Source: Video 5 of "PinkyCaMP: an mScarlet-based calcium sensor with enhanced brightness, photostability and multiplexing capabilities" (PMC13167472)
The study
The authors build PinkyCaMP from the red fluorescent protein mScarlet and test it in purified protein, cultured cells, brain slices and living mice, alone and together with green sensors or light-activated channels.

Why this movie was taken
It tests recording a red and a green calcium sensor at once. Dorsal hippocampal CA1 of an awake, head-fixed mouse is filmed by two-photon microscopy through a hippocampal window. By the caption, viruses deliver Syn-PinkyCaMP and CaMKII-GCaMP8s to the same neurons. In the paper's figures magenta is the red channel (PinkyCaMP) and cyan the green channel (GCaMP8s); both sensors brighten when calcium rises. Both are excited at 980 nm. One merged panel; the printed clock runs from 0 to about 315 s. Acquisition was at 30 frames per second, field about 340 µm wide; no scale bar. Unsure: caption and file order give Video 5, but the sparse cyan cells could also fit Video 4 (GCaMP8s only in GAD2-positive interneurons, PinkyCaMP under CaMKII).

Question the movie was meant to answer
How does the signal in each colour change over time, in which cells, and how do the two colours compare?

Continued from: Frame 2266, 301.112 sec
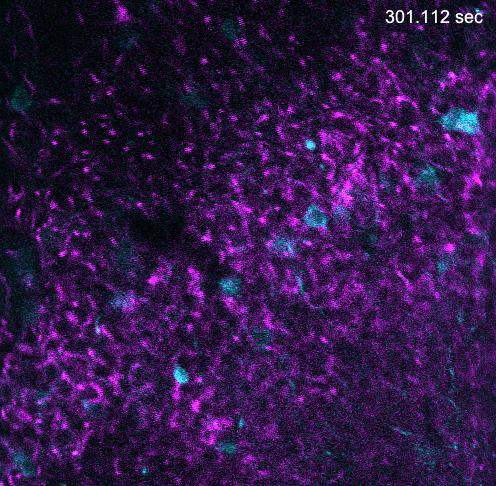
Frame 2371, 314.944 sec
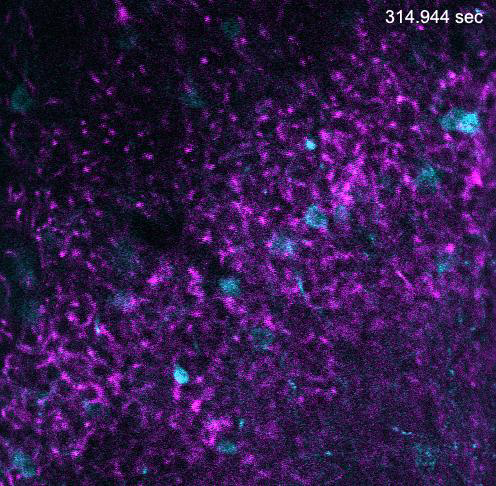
The GCaMP8s neurons are mostly at rest and share one small rise at 310.7 s. The central ring-shaped soma, the soma below the tapering structure, the lower-left corner soma and the lower-right neuron with its beaded dendrites brighten together by roughly a third for about half a second, and are close to rest at 311.2 s. The lower-centre body does not join in, so recruitment varies between events. A weaker rise at 303.2 s suggests that common input fluctuates without fully stopping. PinkyCaMP processes keep their pattern.

A PinkyCaMP neuron on the right fires just after this: its angular soma rises from 311.8 s, peaks at 312.8 s and has lost most of its signal by 314.9 s, as expected for a short burst in the cell that fired at 292.6 s. GCaMP8s shows no counterpart. A pointed PinkyCaMP patch at the right edge strengthens by 305.9 s and persists with fluctuations, through sustained calcium or slight refocusing.

Throughout the movie, no soma clearly responds in both sensors, which fits largely separate populations, probably PinkyCaMP pyramidal cells and GCaMP8s interneurons, better than the caption's co-expression; identity remains unproven.

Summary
CA1 neurons turn firing into calcium signals: spikes open voltage-gated channels, and pumps and buffers then clear the calcium. Here the two sensors report two different activity patterns. PinkyCaMP fills dense neuropil that mostly keeps its pattern, while single somata fire in isolation. One neuron on the right flashes at least nine times, including near 1, 21, 114, 142, 189, 292 and 313 s, usually for 1 to 3 s. A mid-right neuron fires near 60, 84, 100 and 221 s and takes about 10 to 20 s to clear; a separate soma about 30 µm away fires near 26, 235 and 286 s. GCaMP8s marks sparse somata and dendrites that activate together. Four large activations roughly double their signal: near 1.6 s, from 40 to 60 s, from about 178 to 186 s, and from 227 to 250 s. Between them lie dozens of small shared rises of about a second. In the last three, the tissue shifts after the GCaMP8s signal has begun to rise. At 43 s that signal has doubled while PinkyCaMP processes still keep their pattern, the best evidence for calcium rather than refocusing. By 314.9 s most GCaMP8s cells are near rest.

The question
Largely answered for time course, not for sensor comparison. PinkyCaMP reports brief or sustained rises in individual somata; GCaMP8s reports shared rises lasting from about 1 s to 23 s. The 59.6 to 78, 84.6, 142, 220.8 and 286 s events show PinkyCaMP somata without GCaMP8s counterparts; the 40 to 60 s activation shows the reverse. In the paper's file captioned Supplementary Video 4, single somata rise and fall in both channels almost identically. That is what the co-expression design predicts, and this movie lacks it, so the two captions may be exchanged. Separate populations fit best here, but no marker identifies the cells. Because no soma clearly carries both sensors, this movie cannot compare their sensitivity or kinetics on the same event. A merged view also leaves weak co-signals hidden.

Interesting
First, the GCaMP8s cells activate together, in rare sustained episodes and frequent small rises, and the long episodes come with tissue motion. I am confident of the synchrony but not of its cause. Locomotion is a good candidate, since most CA1 parvalbumin and somatostatin interneurons follow running speed (PMC10808551) and brain motion is tightly linked to locomotion onset (PMC5327464). Recording running speed and pupil, with volumetric motion correction and a calcium-insensitive marker, would test it.

Second, the mid-right PinkyCaMP neuron loses half its signal in about 4 to 8 s, against about 2 s in the cell on the right, so sensor unbinding alone cannot set the slower rate. Firing that tapers off, a dendritic plateau, or slow extrusion in a heavily loaded cell could explain it. Targeted patch or voltage imaging alongside PinkyCaMP would separate these.

Third, the large lower-centre PinkyCaMP body, next to a GCaMP8s soma, follows the ensemble, not only in the large activations but also in small rises such as that at 83 s, when the focal plane is steady. It may share the ensemble's drive, unlike the mid-right cell, which shows no such link; light from the adjacent soma could add a little. Motion-corrected correlation of all cells, then silencing the GCaMP8s population, would test whether the link is shared input or a direct connection.

